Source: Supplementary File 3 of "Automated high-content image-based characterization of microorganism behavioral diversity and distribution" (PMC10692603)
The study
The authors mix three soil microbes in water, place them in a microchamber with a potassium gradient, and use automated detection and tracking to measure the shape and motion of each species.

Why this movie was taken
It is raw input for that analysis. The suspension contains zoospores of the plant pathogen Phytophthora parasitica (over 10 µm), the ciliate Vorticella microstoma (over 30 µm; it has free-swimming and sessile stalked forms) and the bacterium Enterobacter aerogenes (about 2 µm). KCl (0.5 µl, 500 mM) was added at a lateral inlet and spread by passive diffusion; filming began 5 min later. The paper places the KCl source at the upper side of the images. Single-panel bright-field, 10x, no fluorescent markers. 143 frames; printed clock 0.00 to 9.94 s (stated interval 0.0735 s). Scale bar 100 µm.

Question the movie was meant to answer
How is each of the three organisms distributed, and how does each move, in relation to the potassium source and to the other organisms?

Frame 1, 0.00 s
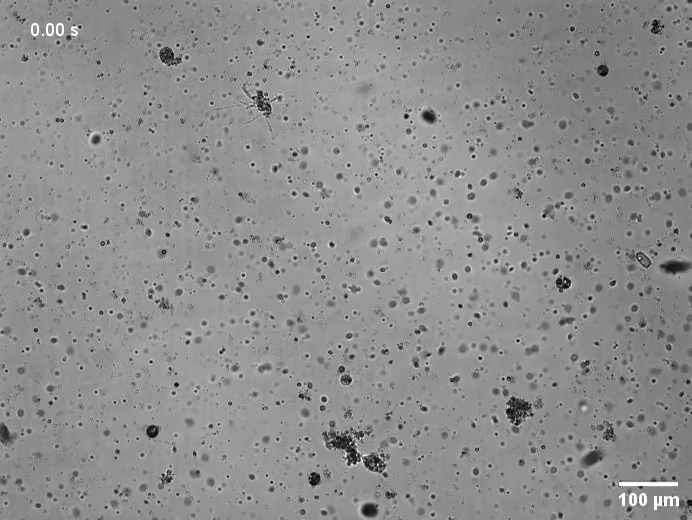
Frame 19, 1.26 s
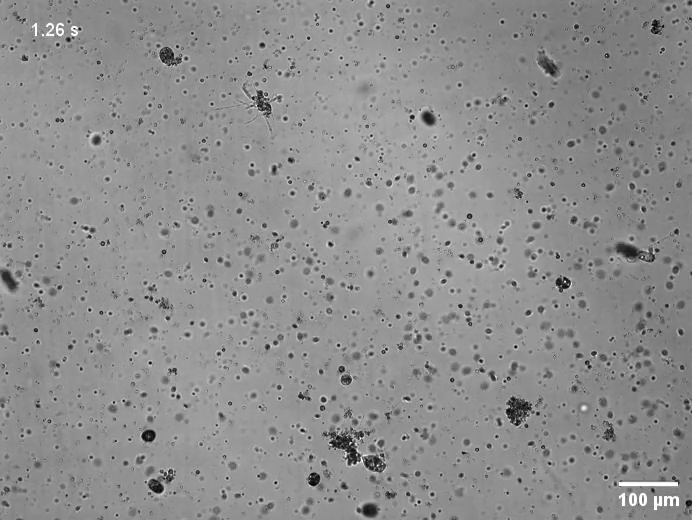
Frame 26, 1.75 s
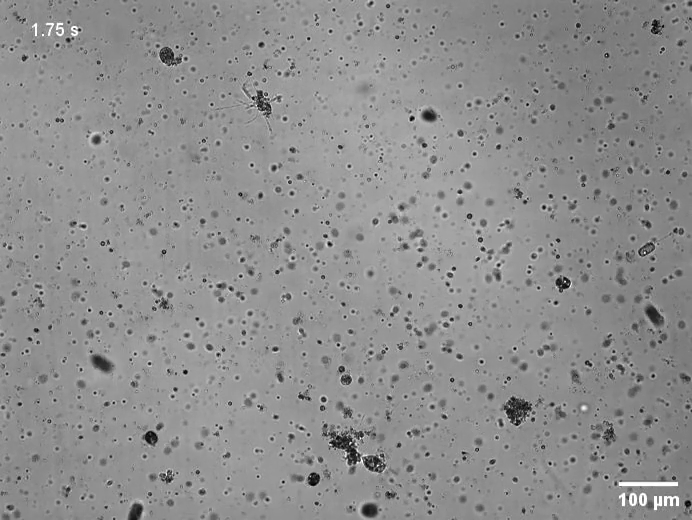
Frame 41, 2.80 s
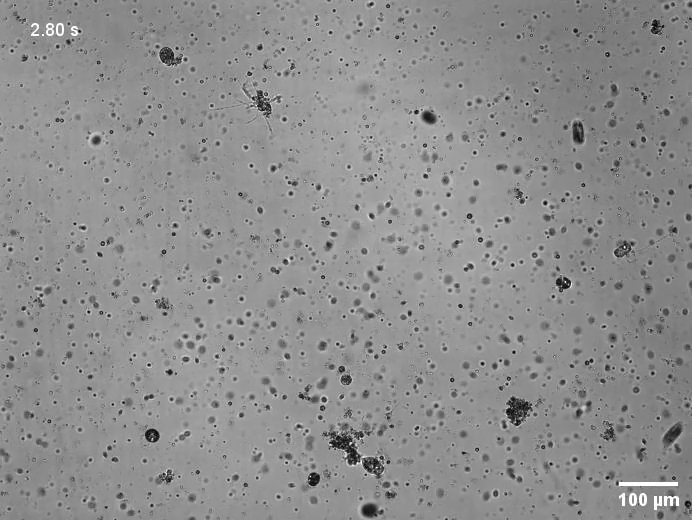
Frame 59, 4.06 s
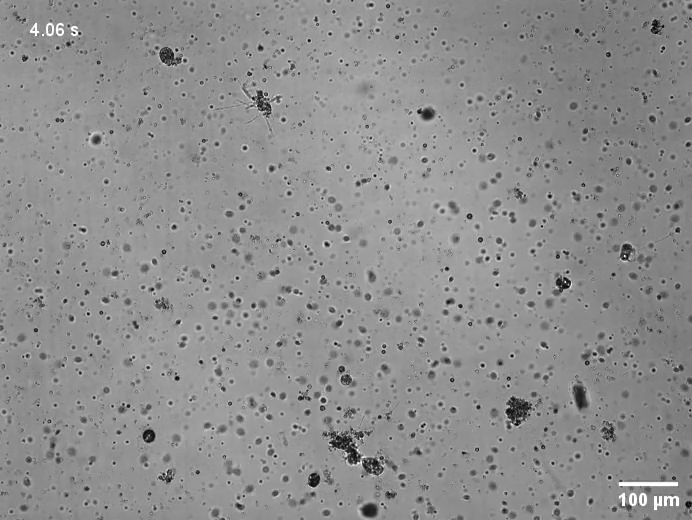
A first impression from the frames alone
A resting translucent ciliate becomes active just after another ciliate visits it. In sampled close-ups from 0.00 to 0.84 s the oval keeps nearly the same tilt and place against the faint ring. A dark telotroch-like swimmer overlaps it at 1.12 s, is still touching or overlapping at 1.26 s, then turns away. From 1.26 s the oval turns horizontal, then tilts the other way, then stands nearly upright and shifts, and it keeps pivoting for the rest of the movie. The order suggests that contact or ciliary flow freed or activated a resting cell. Attempted pairing is a more speculative reading, since Vorticella conjugation involves a free-swimming partner meeting an attached one. This is a single event.

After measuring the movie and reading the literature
Idle ciliate stirs as another brushes past
In one event, a nearly still ciliate lying against what looks like an empty cyst shell began turning fast within about a third of a second of another ciliate passing over it and later swam off, but it had already been creeping round before the visit, so cause is untested.

This is one event in one film, and no test of cause could be run. At the right edge a translucent ciliate, 34 by 18 um, lies in sharp focus on the chamber surface. I followed its tilt with a rotating template in frames 1-15 and 20-36. For the first second it creeps: 14.5 degrees of turning and about 4 um of movement. It is not wholly still. More than half of that turn comes at frames 7-9, before the dark swimmer comes into view at frame 12. The swimmer overlaps it at frames 16-19, slows from about 260-315 to about 150-210 um/s, bends round it and goes. From frame 20 the cell turns at about 118 degrees per second, then about 224, fastest when the swimmer is over 100 um away. Later it slows and nearly pauses around frames 62-68, is at times end-on, then from about frame 93 leaves in loops at about 90 um/s. The stage does not move. So the first reader's order of events is right, and the cell finally swims off; "resting" is too strong.

The late acceleration rules out a mere shove as the whole cause (inference). A better clue is what the cell lay against. With it gone, the median image shows an open cup, about 18 by 22 um, and a straight thread. The same laboratory later reported that telotrochs of this strain may sit immobile right beside the empty cyst wall. I infer a telotroch about to leave its shell. Emergence was not seen, and cup and cell are smaller than their averages.

Whether the visit set it off cannot be told. Timing and the swimmer's tight detour favour contact or flow. The earlier creeping and burst, the smooth build-up, and the fact that 0 of 11 other visited static bodies left their place go against, although those are mostly sessile cells or debris. A swimmer 54 um away and leaving at frame 1 may mark an earlier, ineffective pass. Depth is unresolved in a 400 um chamber. No comparable oval was found in 2 other movies.

The paper treats Vorticella only as sessile or free-swimming. Contact responses in ciliates are known, some delayed by about 150 ms in Paramecium. I found no report of one telotroch waking another. The decisive test is to film released telotrochs beside their shells and compare time to swimming with and without neighbours or a gentle puff of water.

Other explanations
(1) Spontaneous start, visit coincidental (about 45%). For: 14.5 deg of net same-direction turning before contact, with a 57 deg/s burst at frames 7-9 and no swimmer visible; smooth build-up over about 16 frames; a round ciliate at (151,432) moves throughout with only two brief near passes; a swimmer about 54 um away at frame 1 was heading away, so a close pass just before filming may have had no effect (inference). Against: coincidence of timing, though the event was chosen for it. (2) Purely passive turning by contact or ciliary flow (about 10%). Can explain frames 15-20 and perhaps part of 20-25, when the swimmer was still 50-90 um off; cannot explain the fastest turning at frames 31-36 or the departure. (3) Overlap in projection only: chamber is 400 um deep, oval sharp, swimmer blurred; touch is unproved. Slowing and tight turning at frames 16-18 suggest a close approach. (4) Conjugation attempt (<3%): overlap about 0.3 s, no attachment. (5) Drift, splice or global focus change: excluded.

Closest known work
Nearest, opened by passages: PMC13731103 (2026, same laboratory and strain): telotrochs after release are free-swimming or immobile beside the empty cyst wall, basal end first. Same: translucent quiescent telotroch-like cell beside a shell. Differs: the passages read describe no onset of swimming linked to another cell; their telotrochs average 1596 um2 and cysts 571 um2 (about 27 um across), against an 18 x 22 um cup here. What is left as new: only the timing of one onset with one visit. PMC10206458 (opened by passages): Paramecium avoiding reactions at pillars, about 10% of contacts, two-thirds delayed about 150 ms. Same: contact-evoked ciliary response at a comparable latency. Differs: swimming cell, inert obstacle. Not opened, abstracts only: PMC3389611 (ciliate epibiont detachment), PMC9663998 (Stentor swimming to adhering), PMC4070682 (Colpoda excystment). Spirostomum flow-triggered contraction is memory only; search a check did not return it.

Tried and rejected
Threshold segmentation of the oval failed where zoospores touched it, so angles for frames 1-15 and 20-36 come from rotational template matching. Passive push as the whole cause rejected on the later acceleration and departure. Drift and repeated frames rejected. Frame differences of other static bodies are contaminated by swimmers and zoospores, so they were used only to list visits; that no visited body left comes from the strips in a check. First crop coordinates for control bodies were wrong, corrected in a check. Vacuole pulsation: no clear cycle in 36 frames, too short to decide.

